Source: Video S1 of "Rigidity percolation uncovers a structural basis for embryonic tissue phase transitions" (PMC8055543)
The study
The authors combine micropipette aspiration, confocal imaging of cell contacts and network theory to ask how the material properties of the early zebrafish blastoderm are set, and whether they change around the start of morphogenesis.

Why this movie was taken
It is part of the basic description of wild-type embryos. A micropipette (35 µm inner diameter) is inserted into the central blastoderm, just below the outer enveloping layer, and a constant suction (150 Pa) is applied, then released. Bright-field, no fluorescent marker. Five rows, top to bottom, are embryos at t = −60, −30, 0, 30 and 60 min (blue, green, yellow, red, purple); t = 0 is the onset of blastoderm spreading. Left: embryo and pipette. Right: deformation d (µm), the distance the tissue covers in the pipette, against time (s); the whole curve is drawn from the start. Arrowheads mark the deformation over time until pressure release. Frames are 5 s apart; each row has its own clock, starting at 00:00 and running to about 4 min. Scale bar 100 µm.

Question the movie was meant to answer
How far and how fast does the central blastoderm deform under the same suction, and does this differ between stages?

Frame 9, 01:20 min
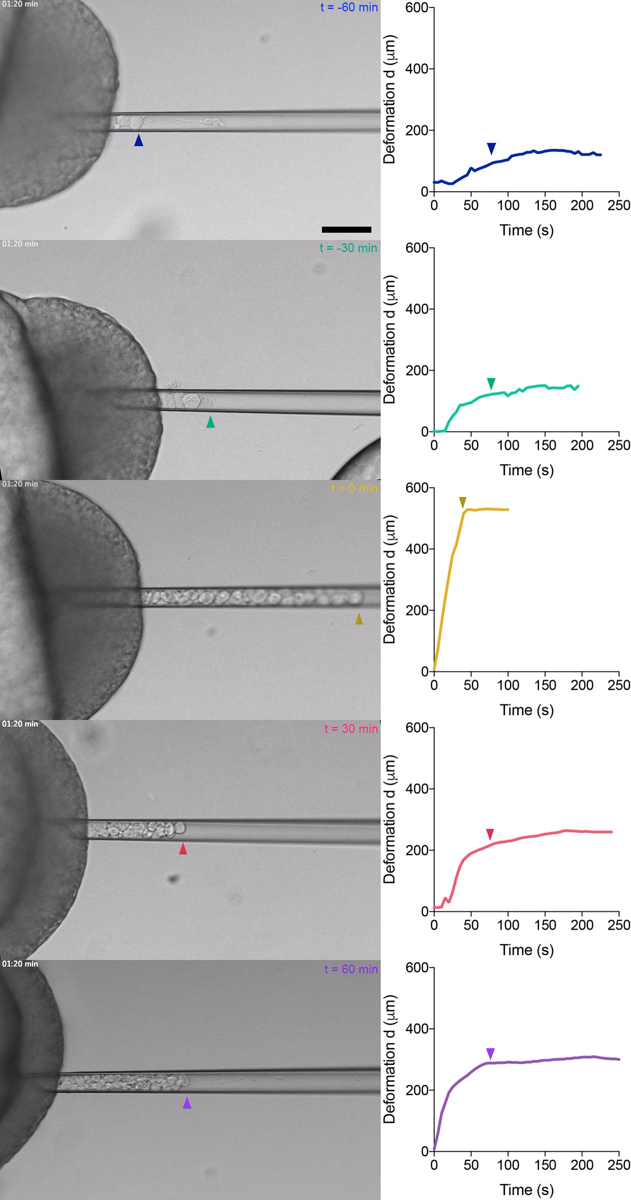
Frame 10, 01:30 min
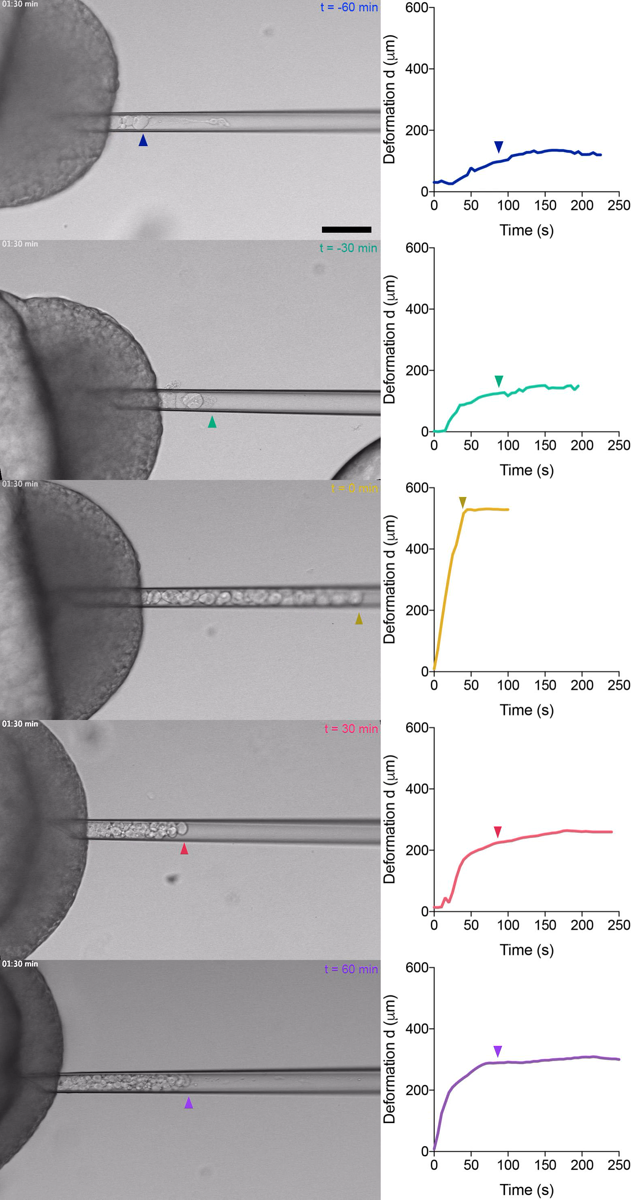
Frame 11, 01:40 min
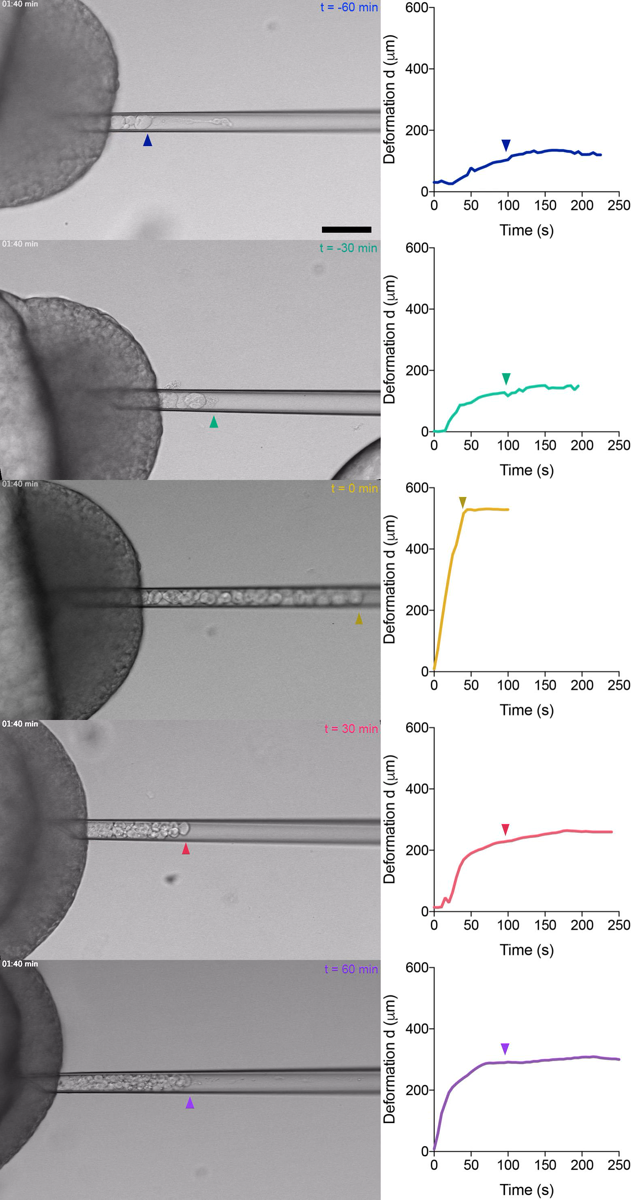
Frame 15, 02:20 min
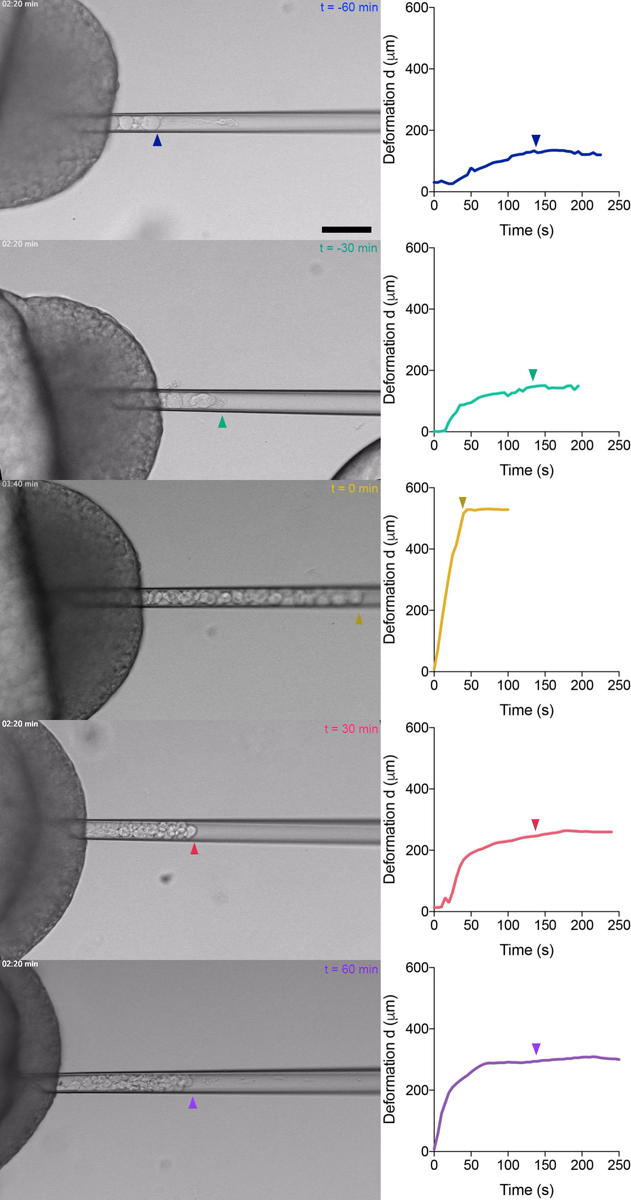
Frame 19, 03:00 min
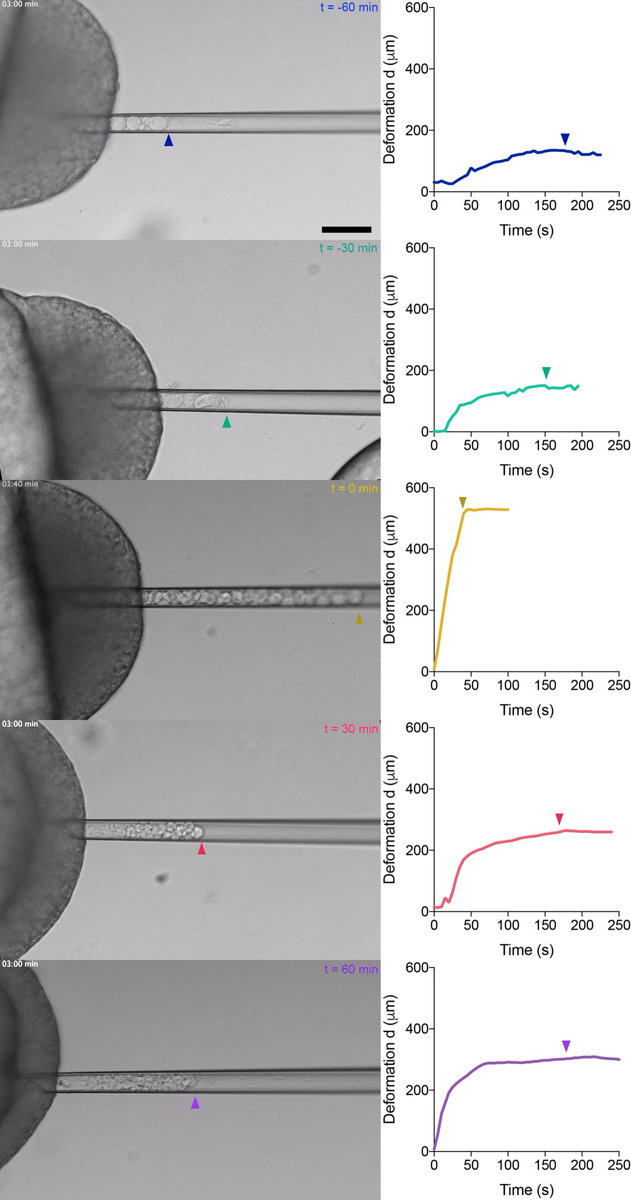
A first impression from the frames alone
The 60 min column behaves like a compressible plug: its rear gains on its front under suction, then falls back further after release. Under suction the rear of the column advances more than the front (notes: about 8 vs 5 µm by 02:20, then 12 vs 8 µm by 03:00). After the marker stops near 215 s the rear also retreats more (about 12-14 vs 6-8 µm), so the column shortens and then partly re-expands. Established: aspirated tissue usually creeps through stretching and cell rearrangement. Inference: fluid drawn through the gaps between cells may push the rear of the column forward, and the column relaxes when the pressure drop ends. If so, the late 60 min creep partly reports compaction and permeability rather than viscosity of the source tissue. The differences are only a few micrometres, one embryo is shown, and uneven glass friction could give the same pattern.

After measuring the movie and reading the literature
Fluid appears to slip past aspirated cell column
In the one 60-minute embryo shown, the column of cells sucked into a glass tube shortens from the back while specks in the fluid ahead outrun it, and when suction stops the specks turn back and the column partly lengthens again.

Untested first: no labelled fluid, no depth information and no second 60 min embryo are available, so the mechanism cannot be settled here.

The observation holds in the one embryo shown (1 of 1 at 60 min) and is larger than first reported. Cells tracked from 80 to 220 s advance 35 µm at the rear but 18 µm at the front. A 212 µm stretch shortens to 196 µm and regains 207 µm within a minute of release. Upper and lower halves agree, dirt on the glass stays nearly still and wall sharpness shows no trend. The same tracker finds near-rigid movement in the 30 min column. The widening glass predicts about 2% shortening, against 8-12% in the rear three segments.

Specks ahead of the column act as natural tracers. Over suction as a whole, 2 of 2 specks with a measured ratio move more than twice as far as the front (about 4.6 and 2.4 times), and after release both turn back more than twice as fast. In a sealed tube a midline speck should not exceed about twice the plug's speed, so I infer that fluid leaks past or between the cells. At -60 min, one speck moves at about the front's speed. Behind the 60 min column the image turns pale while the embryo edge drifts back. The simplest account is that few cells follow, fluid sweeps the loose rear onto a slower front, and backflow carries it back.

Several results weaken this. In the second half of suction speck A no longer outruns the front (ratio about 0.9), though B does. A third speck stops beside dirt. The 30 min column falls back more at its rear than its front (3.0 vs 1.6 px) without having shortened, so rear-heavy recoil alone is not evidence of compaction; friction with elastic recoil may suffice. At -60 min the column shortens after release. Whether fluid runs between cells or along the glass, and whether the column loses volume, is not shown.

The source paper derives viscosity from tip aspiration and retraction rates and plots tip distance only, in the text searched and figures opened; Figures 2, 3, 5 and S2-S4 were not opened. Its curve rests on 129 embryos, and one embryo does not overturn it. Leak flow past aspirated tissue is known: a spheroid study discarded such runs. What remains new is the shortening with partial recovery beside reversing specks, in one embryo. The use is practical: for a run like this, tip creep may partly reflect leak and friction.

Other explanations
1. Glass taper: wall separation rises about 0.013 px/px; conserved volume predicts -1.3 to -2.3% against -8 to -12% in the rear three segments; it could account for much of the front segment (-2.3 vs -1.3%). As main cause 0.05.
2. Focus or stage shift: dirt and walls are stable. 0.03. Falling rear contrast may still include cells leaving the focal plane.
3. Uneven wall friction with elastic recoil: gives a graded profile, a fast first recoil, and the small rear-heavy recoil at 30 min; does not explain specks outrunning the column. As main cause of the strain 0.25.
4. Rearrangement or bulging in depth at constant volume: not excluded by one focal plane. 0.25, compatible with leakage.
5. Leak along the glass, or entry of outside fluid at the tip, versus permeation between cells: not separable here; about equal given a leak.
6. Specks moving by themselves or sticking: sticking is likely for C; self-movement unlikely for A and B because both reverse at release. 0.05.

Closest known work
Nearest: PMC10045894 (opened by keyword), spheroids in aspiration channels: when a spheroid did not fully block the channel a clear flow was visible and those runs were discarded. Same: leak flow past aspirated tissue as a known fault. Left as new: the graded rear-first shortening, its partial recovery, and specks that reverse at release, in one zebrafish embryo.
PMC3011006 (opened by keyword): Xenopus embryo micro-aspiration; models stretch and compression and notes slippage past the channel opening after release. Differs: elastic model, no fluid tracer in the passages read.
PMC8064746 (opened): summary of a study in which cell aggregates lose volume under global osmotic compression. Differs: no pipette.
PMC12448319 (opened by keyword): compressible pericellular matrix and gaps in Xenopus gastrula; possible basis only.
PMC5364273 (opened by keyword): zebrafish doming; no matching passage.
PMC9803713 (opening of abstract only): flow through clogs in tapered channels; physical analogue.
Guevorkian 2010 and Petridou 2019 are cited by the source and were not opened.

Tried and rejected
Taper as main cause: too small. Drift and focus: stable. Near-zero forward-backward tracking closure is a weak test; the separate upper and lower halves are better. The -30 min row scored 0.33-0.56 and is not used; 0 min has too few frames. The first -60 min tracer kymograph was swamped by brightness change and redone. A script error lost the automatic nose positions, so front motion comes from patch tracking. Large debris in the -60 min pipette stops and was not used. The 30 min row has no usable moving speck, so its leakage is unknown. Dropped on re-check: the statement that leakage is shown equally throughout suction (speck A late ratio about 0.9), and that the larger rear fall-back is a sign of earlier compaction (30 min shows it without). The idea of stage dependence is not claimed.

